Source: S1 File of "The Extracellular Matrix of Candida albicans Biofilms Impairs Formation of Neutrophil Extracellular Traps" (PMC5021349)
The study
The authors put human neutrophils, purified from the blood of healthy donors, together with biofilms of the fungus Candida albicans or with free-living (planktonic) fungal cells, and compare how the neutrophils respond.

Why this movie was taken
To watch live neutrophils in the presence of a biofilm. The biofilm (probably the wild-type strain SC5314; the strain is not stated for this movie) was grown for about 18 h on the sidewall of a straight microfluidic channel, then washed, and neutrophils were added. Single panel, bright field with green fluorescence overlaid. Green is Calcein AM, loaded into the neutrophils beforehand; the fungus is unlabelled and seen in bright field, as hyphae and yeast. 10x objective, 37°C, one image every 60 s, played at 5 frames per second. The printed clock runs from 0 to 85 min (the caption says 90 min). No scale bar.

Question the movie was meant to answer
Do neutrophils respond to a C. albicans biofilm, and if so, how do their position, movement and shape change over time?

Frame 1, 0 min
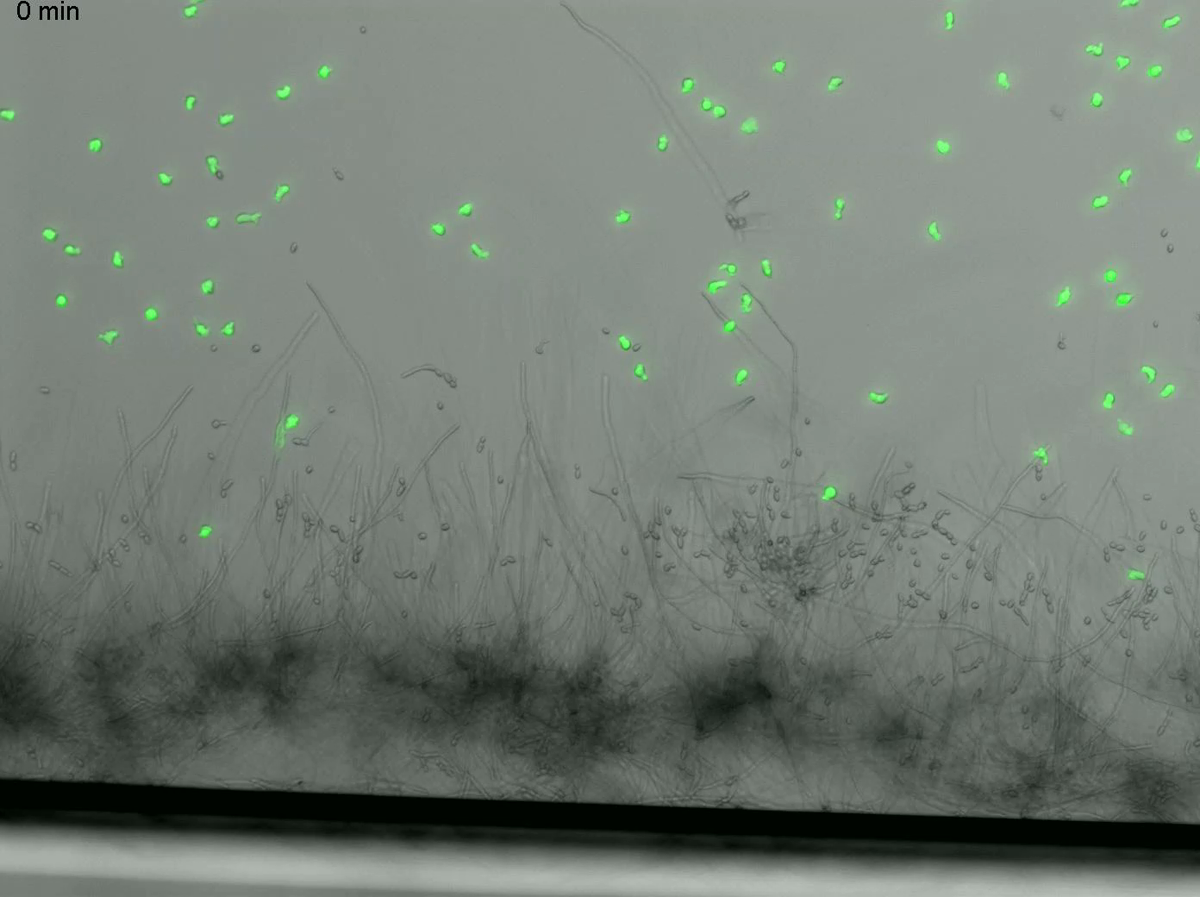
Human neutrophils here face a fungal mass far too large for any one of them to swallow. Over about 18 h, C. albicans has built a biofilm on the channel sidewall: a dense basal mat of tangled hyphae, long hyphae reaching into the lumen, and yeast cells scattered and clustered among them. Biofilms also secrete an extracellular matrix, not resolved here, whose production has been linked in other work to impaired neutrophil trap release (PMC5607871).

Neutrophils normally sense chemoattractants and fungal wall sugars such as β-glucan, polarise their actin, crawl to the target, and then engulf yeast or spread along hyphae. They kill with oxidants and granule proteins, and on large targets may release their chromatin as extracellular traps (NETs). The movie asks which of these steps a biofilm triggers. Calcein is trapped by live, intact cells, so it outlines cell shape, and its sudden loss would suggest membrane rupture.

At the start, nearly all of the several dozen neutrophils lie singly in the open lumen, and only a handful are among the hyphae. One of these is already stretched thinly along a fringe hypha with a compact cell beside it, so contact spreading had begun before filming. The cells are brightly loaded, so viable. Many are already elongated or two-lobed rather than round, suggesting they have adhered and begun polarising, though one frame cannot show whether they are migrating or in which direction.

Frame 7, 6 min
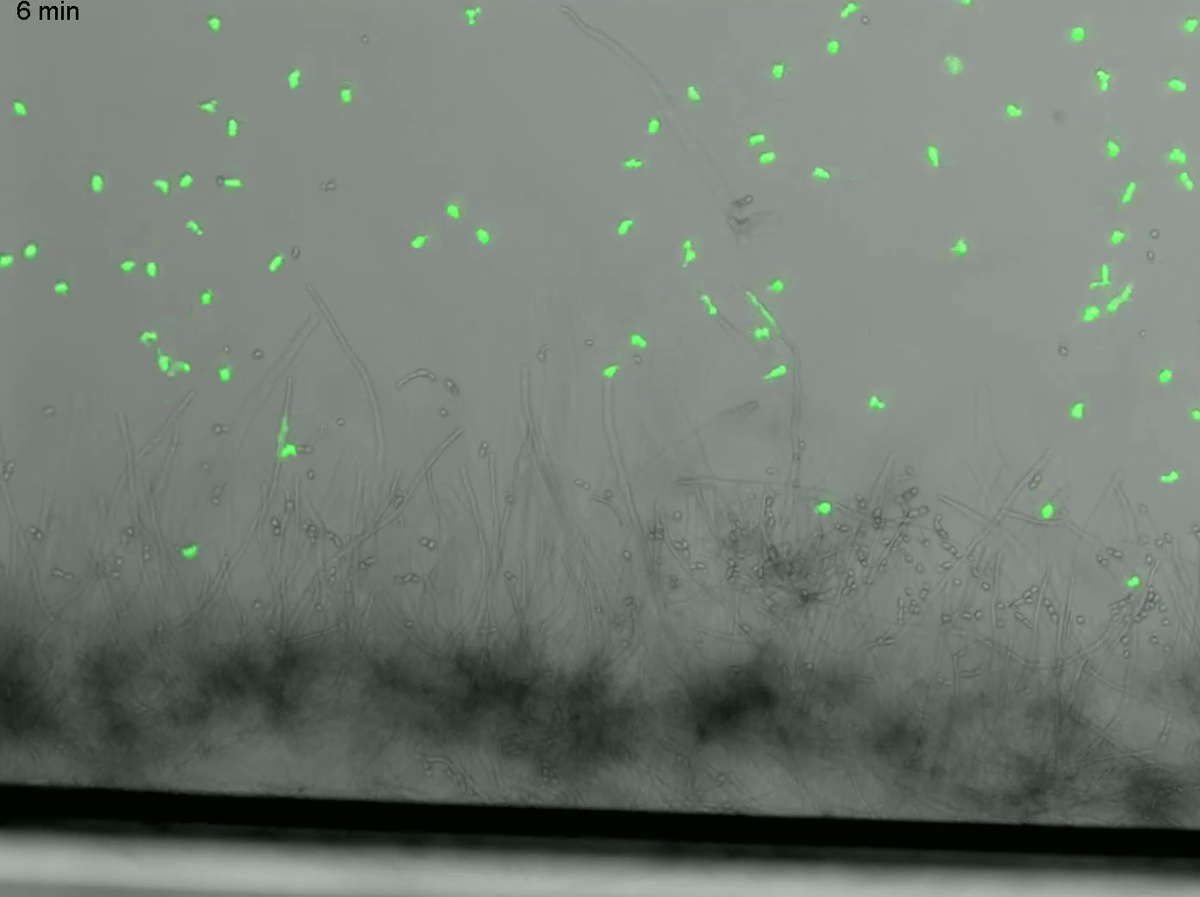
The neutrophils are migrating, which settles what the first frame could not: lumen cells change outline every minute and typically move a little under half a body length per minute, only a few exceeding a full one. Such remodelling fits actin-driven crawling, with protrusion at the front and myosin contraction at the rear, rather than passive drift, since nearby yeast barely shift. Headings are mixed and many paths wander, so this looks mostly like random search, without a strong common gradient. One cell at the fringe does move deeper among the hyphae, but only a handful are there, about as before.

Contact changes behaviour locally. By 5 min a neutrophil near the tip of a long projecting hypha, one of two neighbouring filaments that reach into the lumen, has stretched into a thin strip along it, and still holds that shape at 6 min. In the fringe, the compact cell that lay beside the already spread one now presses onto the same hypha. This is probably integrin-mediated adhesion, perhaps through CR3, and attempted engulfment. A few lumen cells lie close together, too few to call swarming. Calcein stays bright, giving no sign of widespread lysis.

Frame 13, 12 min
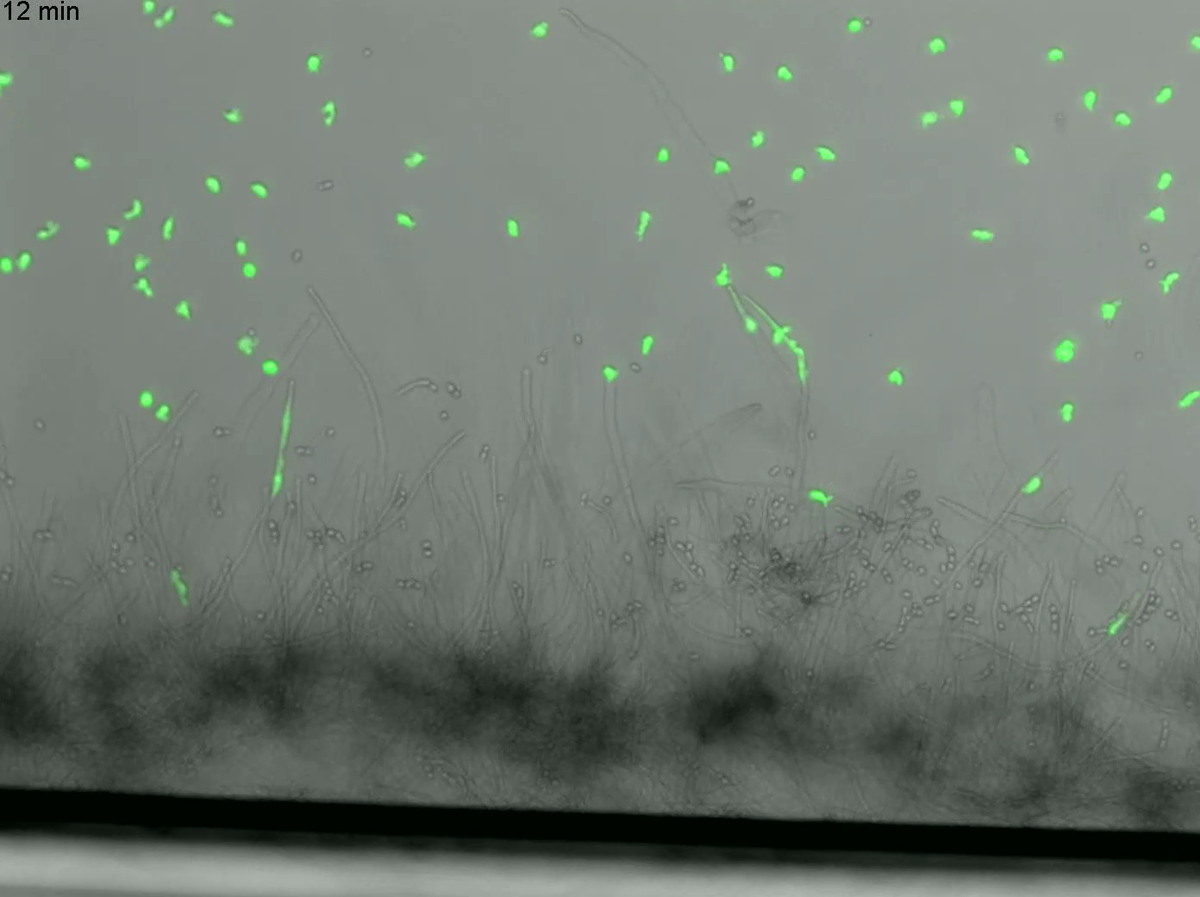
Neutrophils that touch projecting hyphae now stay and spread, and the hyphae bend under them. On the long hypha already occupied at 6 min, neighbouring cells join: one stretches along the adjacent straight filament by about 7 min, and another reaches the bend and elongates by 10 min. Between 7 and 8 min, just after its cell attached, the straight filament's tip swings toward the occupied hypha by about one body length, far more than the field drifts. Pulling by the adherent cell is the likely cause, since growth would not swing a filament so abruptly; in other work macrophages fold C. albicans hyphae through β2-integrin and actomyosin (PMC8053999). At least three or four cells now lie on the paired filaments, with borders that calcein cannot resolve. The joiners started within a few body lengths, so chance contact could explain this; short-range signals such as LTB4 or IL-8 are possible but untested here.

On a fringe hypha, the compact second neutrophil merges with the spread one by 7-8 min and works toward the hyphal base, so two cells share a strip several body lengths long. This suggests attempted engulfment of a target too long to enclose. Two deeper cells also elongate and edge inward, but none enters the basal mat.

Lumen paths remain mixed, and a loose group there disperses, arguing against swarming. Calcein remains bright.

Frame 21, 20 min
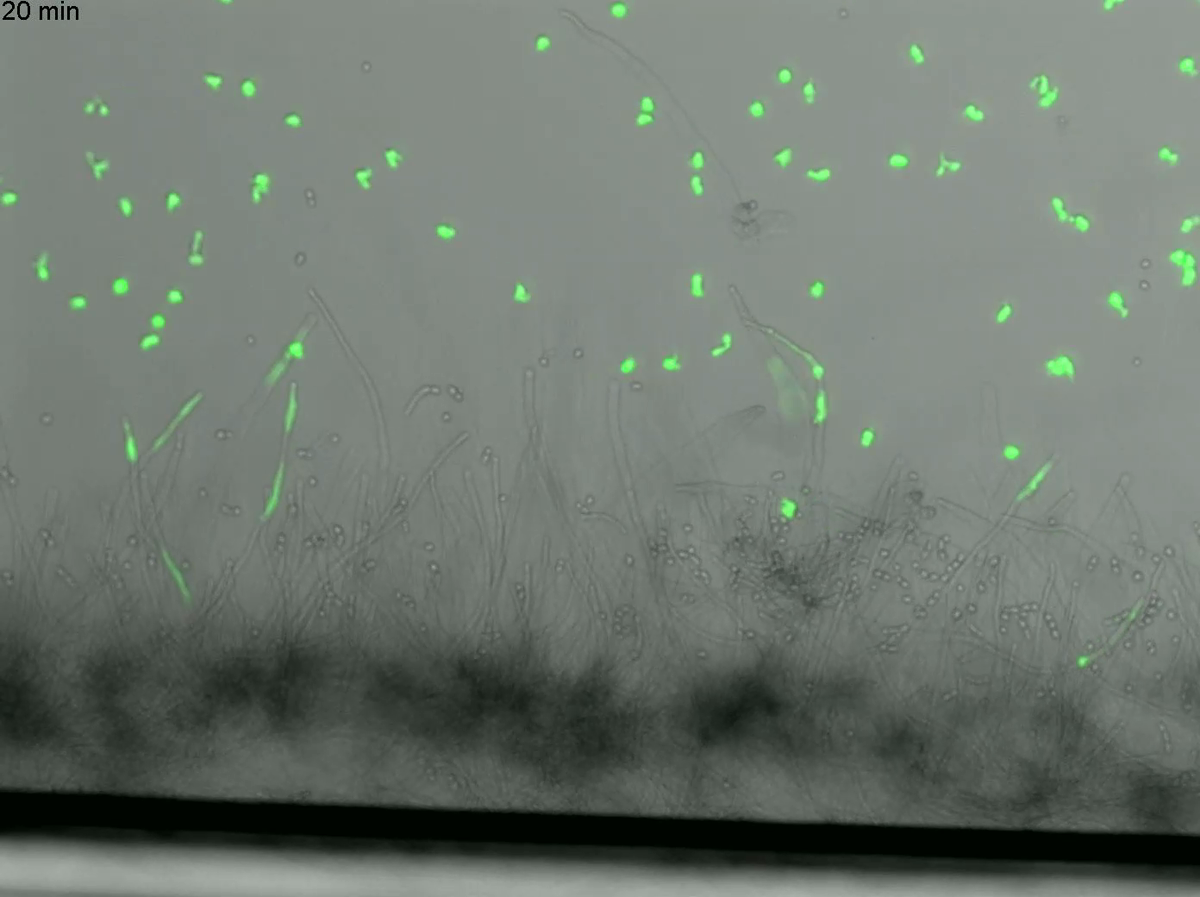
Neutrophils are now spreading along more fringe hyphae, each probably attempting to engulf a filament too long to enclose. One stretches along a previously empty hypha by 14 min, another lengthens on a neighbouring filament by 16-19 min, and a third turns spindle-shaped by 20 min. The shared long strip now resolves into two bright bodies. On the opposite side, a cell flattens along its hypha, while a deeper one becomes a dim thread with a bright end. None enters the basal mat.

On the long bent hypha, the attached cells draw the filament itself: from 13 to 19 min its tip is pulled baseward by about a body length or more, coming to rest against the straight neighbour, whose own tip barely moves. Growth cannot retract a tip, so cell traction is the best explanation.

Contact does not always hold. The straight filament's tip empties, and a compact cell leaves it at about 19-20 min. Lower along that filament calcein becomes broad and faint from 16 min. This could be extreme thinning of a cell that slid down from the tip, defocus or membrane leakage; calcein alone cannot show NET release.

Lumen cells mostly wander. Over the first 20 min about 60% of their steps point toward the biofilm, a drift near a tenth of a body length per minute, so weak attraction or residual flow is possible, but there is no mass convergence.

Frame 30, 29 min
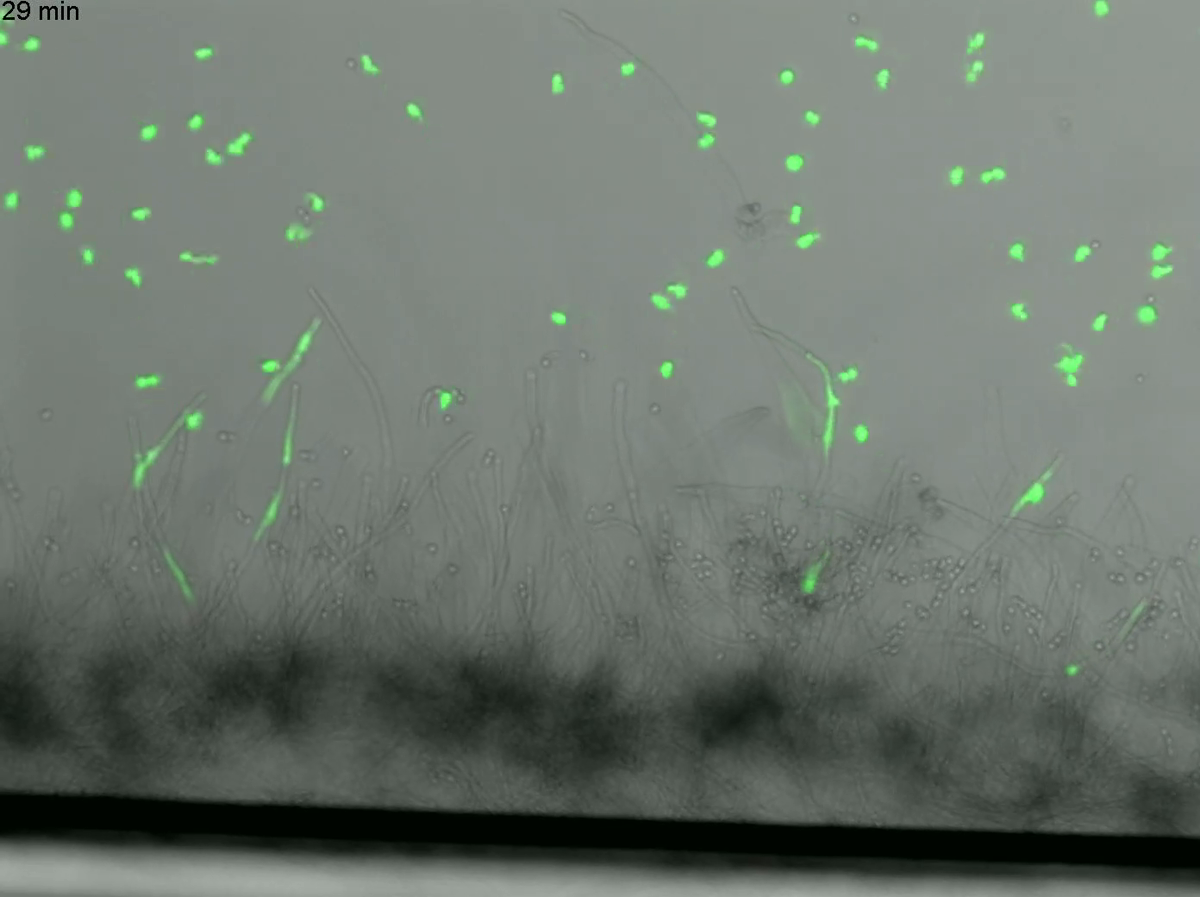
Occupied hyphae are gaining neutrophils, though a touch often does not hold them. On the fringe hypha opposite the paired cells, a wandering neutrophil reaches the stretched one by 22 min and stays. Where two hyphae carried separate cells, the strips meet by 23-24 min and another cell settles alongside. Attachment is selective: a lumen cell lands on the long hypha at 24 min, travels along it to the bend by 28 min, then steps off, probably because its adhesions stayed weak. The chain itself shifts toward the hyphal base.

One cell moves into the yeast-rich tangle by 24 min and stops there, probably held by multiple fungal contacts; it remains above the basal mat. Others pause beside short hyphae or yeast, with no uptake resolved.

The broad, faint calcein patch persists, so it is not an abrupt complete dye loss; its cause remains open. One small clump endures and others disperse, but most lumen cells still wander, without swarming.

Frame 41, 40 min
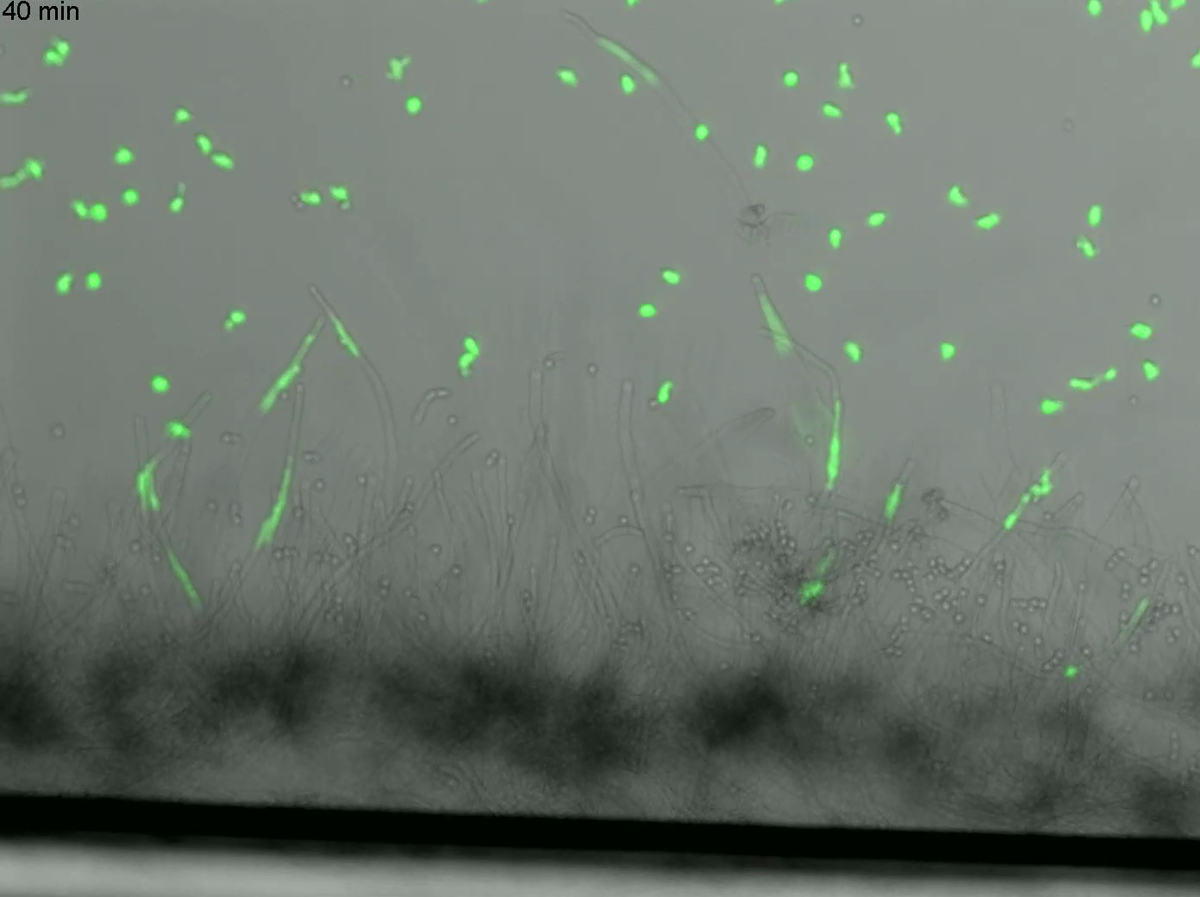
A neutrophil now captures fungus small enough to move. At the short curled hypha, a cell that had arrived by about 27 min climbs over a neighbouring yeast pair by 32-33 min and moves off by 35 min with a dimmer lump in tow, leaving the pair's place empty. Yeast uptake, or at least firm grip, is the best reading; defocus hides whether the pair is fully enclosed.

More neutrophils also commit to hyphae. By 31 min one stretches along the thin filament floating in the lumen and stays. Another reaches the emptied tip of the long straight filament at about 33-34 min, elongates within two minutes, then becomes a broad, dimmer wedge by 40 min, probably as its cytoplasm spreads thinly. That tip also shifts sideways by about a body length, mostly after the cell lands, more than its surroundings drift; traction is plausible, with growth a possible contributor. A cell from beside the chain wanders down to the fringe and wraps a short hypha by 36-38 min, and another settles near a bare tip next to an occupied strip.

The enduring lumen clump breaks up by about 36 min, so no swarm matured from it. The deeper cells barely move and the basal mat stays unentered. Lumen cells still wander and stay bright.

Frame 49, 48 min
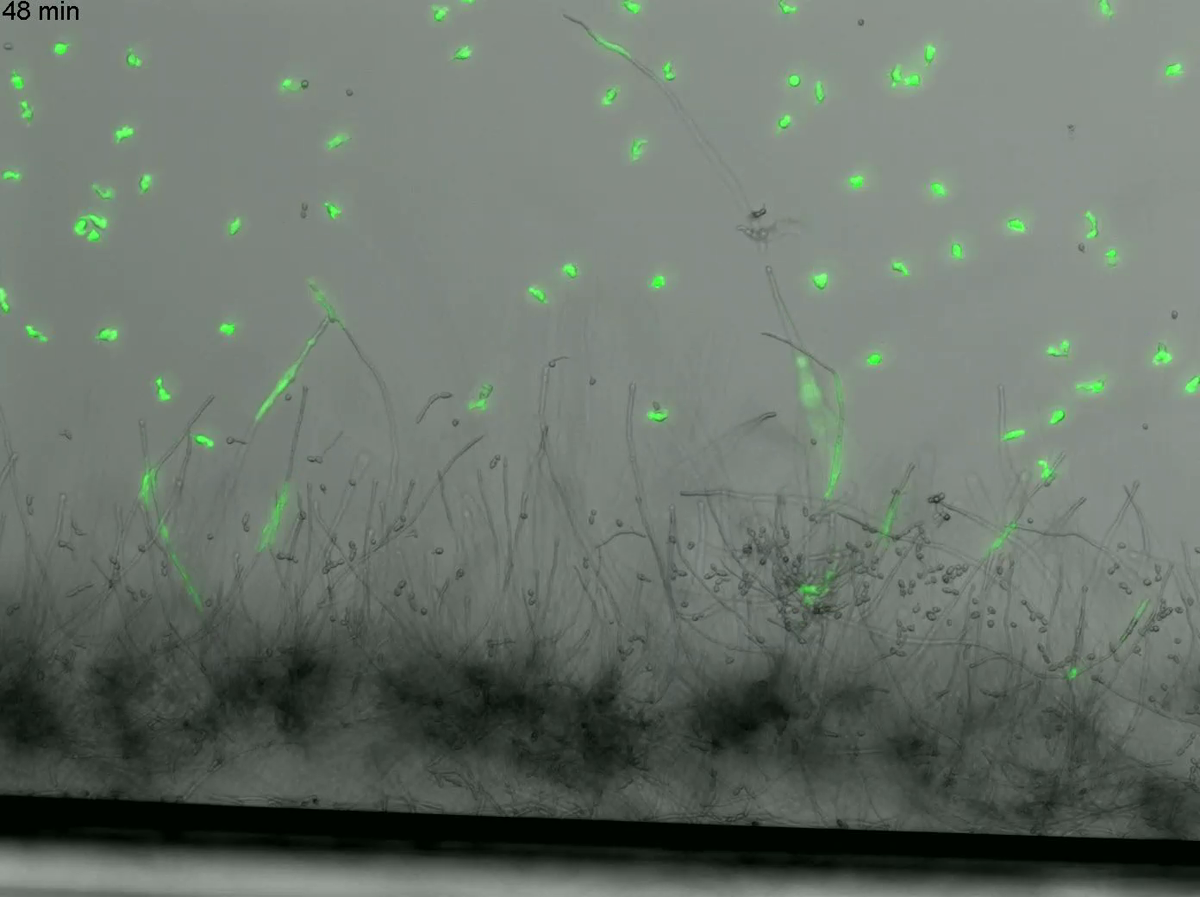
Neutrophils already on hyphae are redistributing along them, often toward the biofilm. The wedge-shaped cell on the long straight filament slides off the tip from 41 min and by 45 min has its bulk below the point where the bent hypha crosses it; by 48 min the tip is bare. It reproduces what the earlier faint patch looked like, broadening and dimming as it slides down the same filament, and by 48 min lies against that patch as a web beside the chain. Free calcein would diffuse away, so this bounded signal favours thinly spread, still-intact cells over leakage, without proving it.

Other attached cells shift too. One strip in the fringe shortens toward the hyphal base by 44-45 min, another extends inward until it meets a deeper strip by about 42-43 min, and a third slides toward its filament's tip. On the opposite side, two cells sharing a hypha separate and the lower moves inward. Probably, adhesions turn over as actin pulls the cells along a target they cannot enclose.

The neutrophil that took the yeast pair is still carrying it: once focus improves at 47 min, a two-yeast body lies within its calcein outline, supporting engulfment or a tight wrap.

Lumen groups gather at 44-45 min and loosen again, so there is still no swarm. Refocusing between 46 and 47 min makes the later dimming unreliable. The basal mat remains unentered.

